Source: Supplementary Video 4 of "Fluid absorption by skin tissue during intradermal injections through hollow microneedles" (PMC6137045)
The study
The authors inject water through a single hollow nickel microneedle (700 µm high, 100 µm lumen) into excised, stretched porcine abdominal skin, and image the tissue by optical coherence tomography (OCT) while recording flow.

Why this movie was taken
It is the high-frame-rate recording (Inj2) of the start of an injection, slowed 10 times. Input pressure is 100 kPa; the inserted needle is retracted by about 0.3 mm in one step during the recording. Single greyscale panel: one vertical cross-section through the approximate middle of the needle, with the skin surface and needle base towards the top. OCT looks from below through a transparent PDMS backing that fixes the lower face of the dermis. Brightness is light backscattered by tissue; water itself gives no signal and looks dark. Signal weakens and noise grows towards the top. No stain. Acquired at 73.9 frames/s (13.5 ms per frame); consecutive images were averaged to reduce speckle. No printed clock. Scale bar 0.5 mm.

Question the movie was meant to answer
Does the skin tissue move or change shape around the microneedle during the early part of an injection, and if so where and when?

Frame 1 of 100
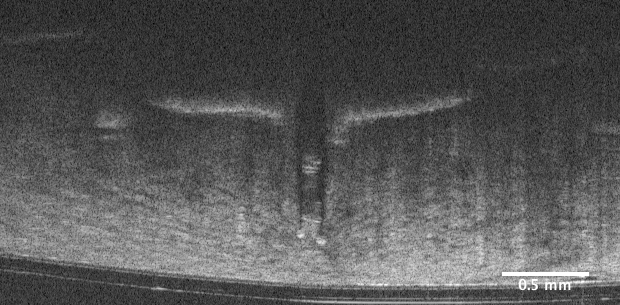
The system is excised pig skin, a thin epidermis over a dermis of interwoven collagen and elastic fibres in a hydrated, proteoglycan-rich gel. The fibre network carries tension, while the gel holds water and resists its flow, so the dermis behaves like a stiff, wet sponge. With no circulation or lymph drainage, injected water can only permeate the matrix, push the fibres apart, or leak back along the needle. The experiment asks which parts of the tissue yield as 100 kPa drives water in, and whether retracting the needle relieves the compression that insertion imposes.

At this point the needle is deep in the dermis, its tip, marked by two bright spots, only about a quarter of a millimetre above the fixed lower face. The bright interface on either side, the skin surface or the needle base against it, bends down toward the shaft, suggesting that the epidermis has been dragged inward and the tissue beneath the tip squeezed. The dermis scatters continuously right up to the tip, with no dark water-filled pocket, so no fluid has visibly collected. Reflective bars within the lumen could be fluid interfaces or a tissue plug. A single frame cannot show whether water is already flowing. The darker upper dermis partly reflects signal loss with depth.

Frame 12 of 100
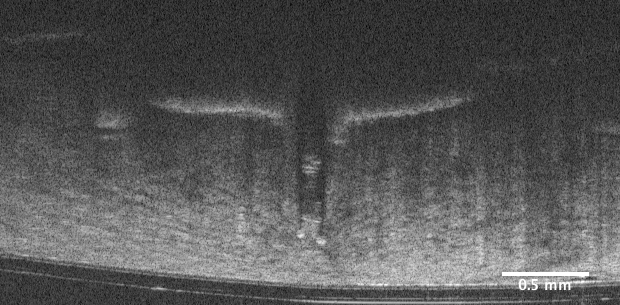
The dermis holds still around the inserted needle. The tip stays the same distance above the fixed lower face, the interface beside the shaft keeps its downward bend, and the collagen texture beneath and beside the lumen does not shift beyond speckle flicker. No dark, water-filled gap opens at the tip, and the reflective bars inside the lumen stay put.

The fibre network therefore appears to be in short-term balance with the needle's load, giving a baseline for judging later movement. If the 100 kPa is already acting, the tissue under the tip is resisting it without visible yielding. Probably the fibres and gel squeezed there leave narrow pores with low permeability, so little water enters. Slow seepage through the matrix would also look like this, as would pressure not yet applied or a blocked lumen; the images alone cannot separate these. Retraction has not begun, so the insertion compression has not been visibly relieved.

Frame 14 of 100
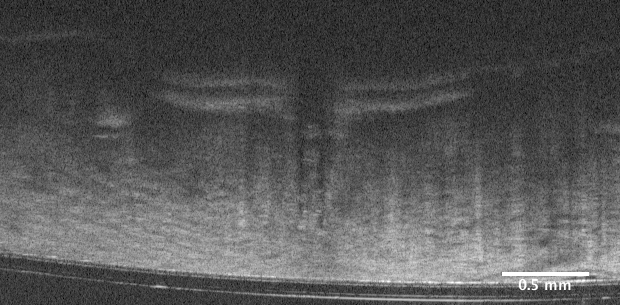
Retraction has started, and the dermis is beginning to lose the load that insertion imposed. Needle, skin surface and dermis first rise together by about 0.05 mm within one frame, so the tissue at first follows the needle, probably through elastic recoil of the compressed fibre network and friction on the shaft. The lower face and its PDMS backing also rise, by nearly 0.03 mm beneath the needle. Either the load had bent the support as well as squeezed the dermis, or the gripped skin is pulling the support up.

The needle then outruns the skin. The interface now appears as two bands about 0.12 mm apart, with the lumen bars doubled, partly because each image blends two successive exposures during fast motion. The upper band is the needle base at its newer position. The lower one mixes the position both shared a moment earlier with a fainter epidermis left behind, so base and skin are just parting.

No dark pocket opens at the tip. Lower compression should widen the matrix pores and ease water entry, but this shows mechanical unloading, not absorption.

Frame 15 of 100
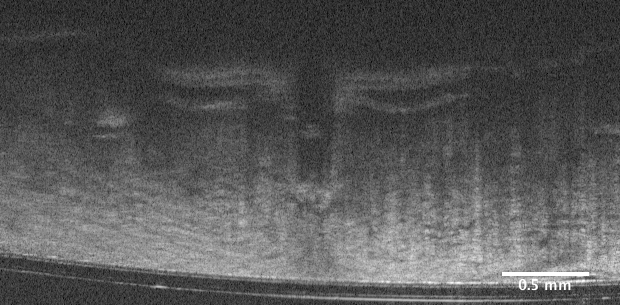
The dermis beneath the needle recoils into the space the tip is leaving. The tip now sits about half a millimetre above the lower face, roughly twice its starting distance, and scattering tissue already fills most of the vacated track. Elastic rebound of the fibre network probably closes it this fast, within about a frame. The track stays slightly darker, which could mean looser, wetter matrix or a shadow, but there is no clear water-filled cavity.

At the tip, an irregular bright patch replaces the paired reflections, probably because two tip positions are blended. The lumen just above it has turned dark, while the bars higher up have travelled with the needle and are fading. Tissue or fluid interfaces in the lumen may be shifting as water starts to move, though blur and shadowing by the metal could also contribute.

The needle base and the epidermis have now clearly separated. The base has risen and broadened, while the epidermis holds nearly its indented depth and breaks beside the shaft. The skin surface therefore recovers more slowly than the needle leaves, as expected of a viscous, water-filled matrix.

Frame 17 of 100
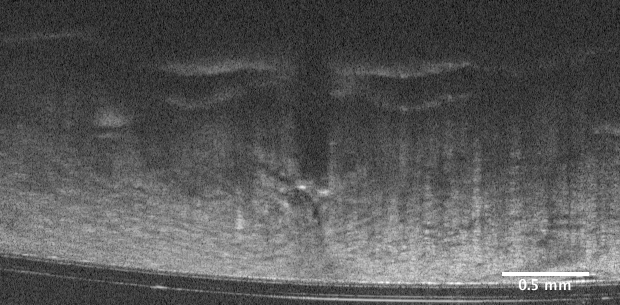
The dermis now yields at the needle tip: dark clefts part its collagen network just as retraction ends. A small pocket first opens just below the tip, with an oblique split running up beside the shaft. Within another frame the pocket settles under the lumen and extends a narrow crack down toward the lower face, while the oblique split becomes less distinct. Water at 100 kPa is probably pushing apart fibre bundles along weak planes, now that unloading has reduced their resistance. Recoil or suction could also tear the matrix, and darkness alone does not prove flow. The deeper dermis and lower face barely move, so the opening is local.

The paired tip reflections are sharp again and the last lumen bar is gone. A cleared lumen fits the onset of flow. The epidermis lies apart from the base and now bends up beside the shaft instead of down, perhaps tented by friction. The base appears to have risen slightly less than the tip, about 0.24 against 0.28 mm. Air in the gap would do this by shortening the optical path, so water has probably not leaked out to fill it.

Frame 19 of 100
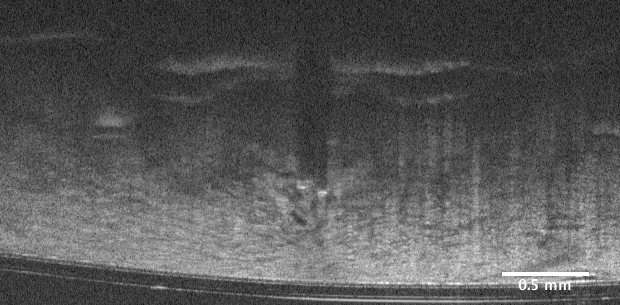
The dermis keeps rearranging after the needle has stopped: water probably shifts between openings in the collagen network rather than enlarging one steady pocket. The pocket against the tip fills in with scattering tissue and the narrow crack below it shortens and fades. By this frame a new oblique slit, roughly 0.1 mm long, has parted the fibres nearly 0.2 mm below the tip. Pressure may be opening a deeper weak plane while recoil closes the first, though fibres moving through the imaging plane could look similar.

The epidermis also rises in both frames, by about 0.03 to 0.05 mm away from the shaft, while the tip holds still. Next to the shaft, on the side of the slit, it arches up almost to the needle base, so the dip made by insertion has turned into a low dome around the needle. With the lower face nearly fixed, the dermis is thickening, probably through delayed viscoelastic rebound plus any swelling by water, with friction on the shaft adding to the dome. The dermal texture changes well beside the needle too, so the adjustment is no longer confined to the tip.

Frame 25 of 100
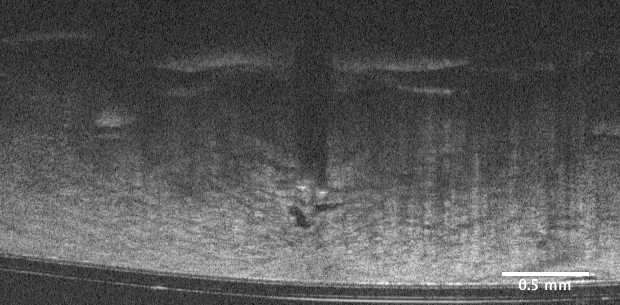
Water now appears to be opening more stable paths through the dermis. The oblique slit below the tip widens and lengthens over about 30 ms, while the collagen network parts along a second cleft on the other side of the needle axis. This cleft lengthens sideways to roughly 0.15 mm. Both then change little, so this pocket persists, unlike the short-lived openings I described before. Sustained 100 kPa probably holds the fibre bundles apart while water seeps into the surrounding matrix; tearing by recoil remains possible, and inflow cannot be measured from these images.

Fine dark streaks also become clearer between fibre bundles beside the tip, suggesting local loosening or wetting along the collagen weave.

The epidermis rises another 0.05 mm toward the still needle base, fastest early and then slowing, while the tip and lower face stay put. Such decelerating recovery fits viscoelastic rebound, perhaps as squeezed matrix draws water back in, with injected volume possibly adding to it.

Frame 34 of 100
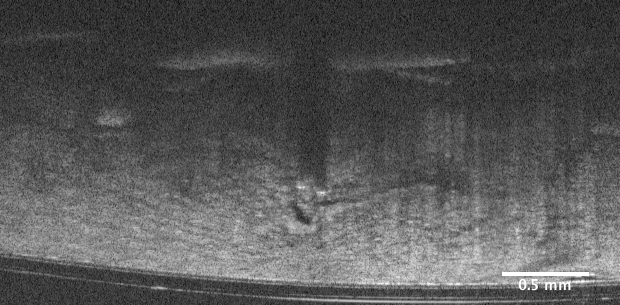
Water is probably now splitting the dermis sideways. Over about 0.12 s, the cleft beside the tip becomes a narrow, slightly rising fissure that reaches about 0.7 mm from the needle and ends in a diffuse dark zone. Its far part darkens first, faintly, and then a thin link to the cleft becomes clear. Water may therefore have arrived partly through fibres outside this section, rather than behind one advancing front. The path runs roughly along the collagen weave, where bundles should separate more easily than they break. Tissue under the far part is pressed about 0.01 mm down while tissue above it rises by several times as much, so the dermis is being opened from within and not just rebounding.

The epidermis over the fissure rises roughly 0.07 mm and tilts, its near end almost meeting the needle base. On the other side it rises less, while the tip and lower face hold still. This asymmetry points to injected volume lifting the upper dermis, with viscoelastic rebound contributing.

The oblique pocket below the tip narrows and its floor rises about 0.02 mm, as a thin bright rim of matrix appears beneath it. The rim may be dermis starting to swell with water, or fibres packed against the pocket wall.

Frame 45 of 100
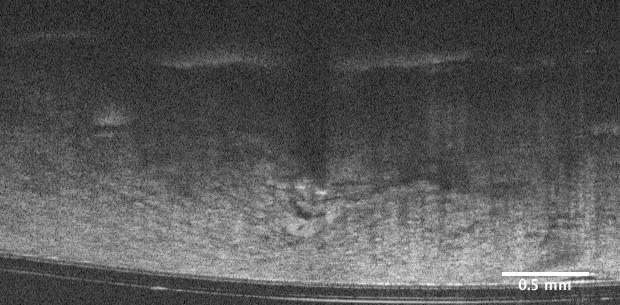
The dermis keeps splitting sideways, and water is probably spreading along the collagen weave much faster than it soaks into the matrix. Over about 0.15 s, the dark zone at the fissure's end extends from roughly 0.85 to 1.2 mm from the needle axis. The tissue over it rises by roughly 0.05 to 0.08 mm, while the deep dermis below sinks slightly. A short oblique cleft also becomes clearer beneath this extension, suggesting that the path branches between bundles. Near the tip, the first link grows fainter while another streak at tip level clears, so flow may be changing route.

The bright rim below the tip grows into a thicker patch and nearly doubles in area, as the pocket above it narrows and its floor rises about 0.03 mm. Matrix is probably expanding there, perhaps by taking up water, and closing the pocket from below.

Over the fissure, the epidermal band rises until it merges with that of the needle base, probably by contact, and the skin just beyond the base's edge lifts as well. The rigid base would then limit further lifting beneath it and favour lateral spread. The tip and lower face hold still, so most of the thickening lies in the upper dermis.

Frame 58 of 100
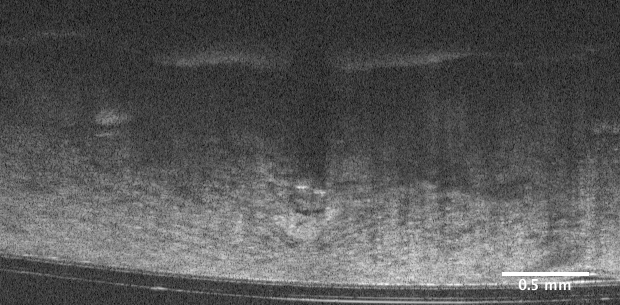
The dermis below the tip is now swelling or loosening, while the lateral splitting comes to an end. Over about 0.18 s, the bright patch under the pocket nearly doubles in area and becomes a wedge. Its lower edge spreads about 0.02 mm deeper, while the pocket, now a shallow cup, thins and rises by about as much toward the fixed tip, and a small cleft inside the wedge closes. The deep dermis hardly moves, so the lower edge is probably a front of change spreading through matrix. Water entering between the fibrils is a likely cause: soaking raises reflectance from pig dermis, probably by separating collagen fibrils (PMC9553522). Elastic recoil of the fibres once squeezed by the needle could add to it. Scattering tissue lies between tip and cup, so any open connection to the lumen may be out of plane.

The dark lateral zone keeps its outer limit near 1.2 mm from the needle axis. Its roof rises a further 0.02 mm or so and then stops, and the lower streak linking it toward the tip fades. Water there has probably stopped opening new tissue. The lower face, tip and epidermis beneath the base barely move, fitting contact that restricts lifting.

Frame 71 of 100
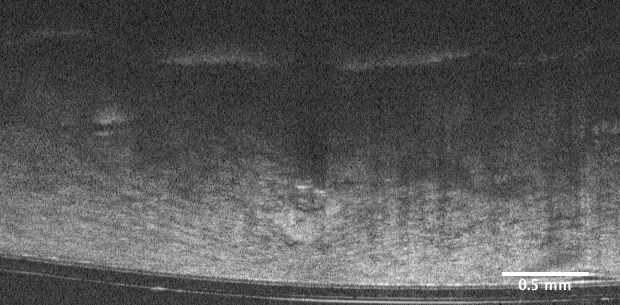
The dermis below the tip keeps changing, although the surface and the needle are still. Over about 0.18 s, the bright wedge enlarges by roughly a third. Its lower edge creeps down about 0.01 mm into dermis that stays in place, and the cup-shaped cleft above it thins to a faint curved line and rises by a similar amount. The matrix there is probably taking up water and expanding toward the cleft, with elastic recoil helping to close it. A strand of weave beside the tip, away from the lateral splits, also rises about 0.01 mm.

The lateral path begins to settle instead. Its part nearer the needle brightens as scattering tissue returns, and its roof sinks by roughly 0.01 mm, so water has probably moved on from there into the matrix or out of plane. The outer dark lens, about 1.0 to 1.2 mm from the needle axis, stays open. The streak beside the tip also stays visible.

The lower face, tip and epidermis beneath the base hold almost still. Swelling near the tip can therefore be taken up inside the dermis, by closing clefts and settling splits, without a measurable change in thickness.

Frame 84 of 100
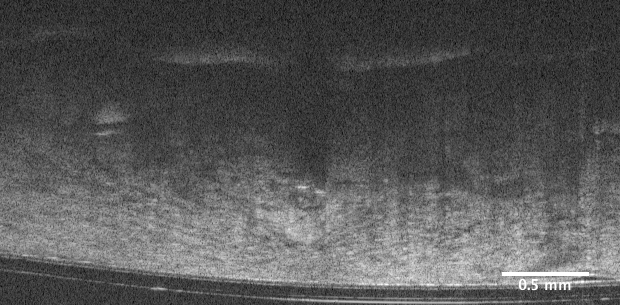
The dermis is slowing toward a new balance but has not reached it. Over about 0.18 s, the bright wedge below the tip grows only a little more, mostly along its arms, which run obliquely up on both sides and farther on the side away from the lateral splits. Its lower edge hardly advances. The curved line above it becomes more broken and rises by less than 0.01 mm toward the tip, so the fibre bundles have probably nearly closed. Water is probably still seeping into this matrix, but more slowly.

The fine texture of the weave keeps changing around the needle and in the upper dermis, clearly more than before retraction, while the deep dermis is again nearly as steady as it was then. Small fibre movements or water shifting between fibres could both do this. Over the inner part of the lateral path the roof sinks by about another 0.01 mm, while the outer lens and the tip-level streak persist.

No new split opens, and the tip, lower face and epidermis against the needle base hold their positions. The large deformation is therefore over, and what remains is local and slow; the images do not measure the inflow that may accompany it.

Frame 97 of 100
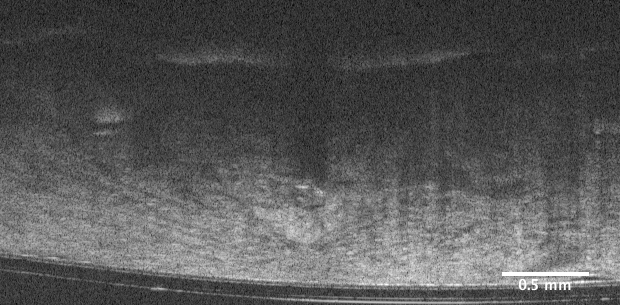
The dermis changes very little over another 0.18 s or so, with no fresh split and no measurable thickening. The bright wedge below the tip keeps its area and outline almost unchanged, and the remnant of the pocket above it rises by under 0.01 mm. Expansion there has nearly stopped in this section, perhaps because the matrix now resists further swelling or because less water reaches it. The weave beside the shaft still shifts its fine texture slightly, more than it did before retraction, so slow rearrangement or seepage continues.

At the far end of the lateral path, the dark lens about 1.0 to 1.2 mm from the needle axis stays about as dark as before, beneath a strand of scattering matrix, without advancing. Water probably still holds the fibre bundles apart there, while the part of the path nearer the needle has partly filled in. The tip, the lower face and the epidermis against the needle base keep their positions.

Across the movie, the large movements belong to retraction and its aftermath: elastic recoil first, then local clefts and one-sided lateral splitting with surface lift, then a slower expansion below the tip. Later absorption may continue through pores and open routes, but near-stillness cannot reveal its rate.

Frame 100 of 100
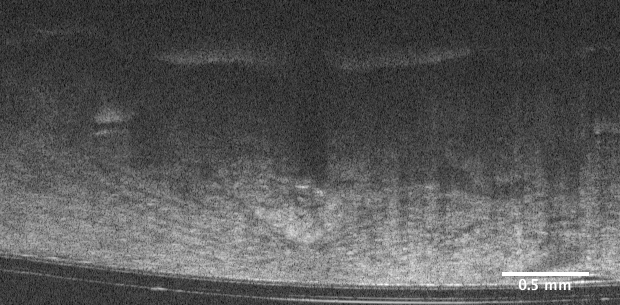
The dermis does not visibly change over these last 40 ms or so: the tip, the lower face, the epidermis against the needle base, the bright wedge below the tip and the remnant of the pocket above it all hold their places. The dark lens at the far end of the lateral path also persists, so the fibre bundles there probably remain parted by water. The interval is too short to show the slow creep seen earlier.

The movie therefore ends with the skin close to balance around a still needle. In this section, the tissue moved most during retraction and roughly the next 0.4 s, first by recoil beneath the tip and then by one-sided splitting and lift of the upper dermis. A slower expansion of the matrix below the tip outlasted these by a few tenths of a second and then levelled off. If 100 kPa is still driving water in, the matrix is probably taking it up through pores and open routes, or passing it out of plane, with little swelling here. A blocked or slowed inflow would look the same, so only the flow record can tell.

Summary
Pig dermis behaves like a stiff, wet sponge: collagen and elastic fibres carry load, while a hydrated gel resists water flow. For the first 0.15 s, the needle held the skin indented and no water-filled space was visible. During retraction, about 0.16–0.2 s, skin and support first rose with the needle; then the needle outran the epidermis, and tissue below the tip filled the vacated track almost within a frame. Clefts opened at the tip from about 0.2 s, and by 0.32 s more persistent ones had formed. The epidermis rose to the needle base, first beside the shaft. By 0.45 s, a one-sided fissure followed the collagen weave to about 0.7 mm from the needle, and by 0.6 s its dark zone reached 1.2 mm. Water under pressure probably drove this splitting, with elastic recoil preparing the way. From about 0.4 s a bright wedge of matrix grew below the tip, spreading deeper while the pocket above it rose and closed. It levelled off at about 1.05 s. The inner part of the lateral path partly filled in, but its outer lens stayed open.

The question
Yes, the skin moved and changed shape. The movie answers where and when clearly for this one section, but only partly answers why. Frames 1–12 show a still baseline. Frames 13–16 show joint lift, recoil and separation of skin from base. Frames 16–25 show clefts near the tip and epidermal rise; frames 26–45 show lateral splitting, uneven lift and slight pressing down of the dermis below the fissure. Frames 29–80 show the wedge expanding; after that, movement is very small, though texture beside the needle still changes more than before retraction. The lower face rose nearly 0.03 mm on retraction and sank back slowly, almost to its starting level. In the paper's other injection (Supplementary Videos 1 and 3), skin also rises to the base after retraction, but clefts below the tip stay open, so the details vary. Without the flow record or a retraction made without water, recoil cannot be fully separated from injected volume, and out-of-plane movement stays hidden.

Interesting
First, the dermis splits on one side along its weave, with the far part darkening before its link to the needle clears. Water probably follows weak planes between bundles, partly outside this section. I am moderately confident; fast volumetric OCT with dyed water, then collagen imaging of the same site, could test it.

Second, the bright wedge starts as a thin rim and grows to about 0.04 mm², while the dermis below it stays in place. The paper's correlation maps of this injection (Supplementary Video 6) show a thin V-shaped band of deforming tissue close to its lower edge. A front of water uptake fits better than a passive scar of the needle track: soaking raises reflectance from pig dermis, probably by separating fibrils (PMC9553522), although those samples soaked for an hour. Release of compression could also brighten it. I am moderately confident; a dry retraction would test it.

Third, the needle base at first seems to rise less than the tip, then drifts up by about 0.05 mm as skin closes the gap, while the tip stays still. Air being replaced by tissue, which slows light, explains this size of shift; water in the gap would give almost none. Little water had therefore probably leaked there when the gap opened. Dyed water and a view of the skin surface could test it.

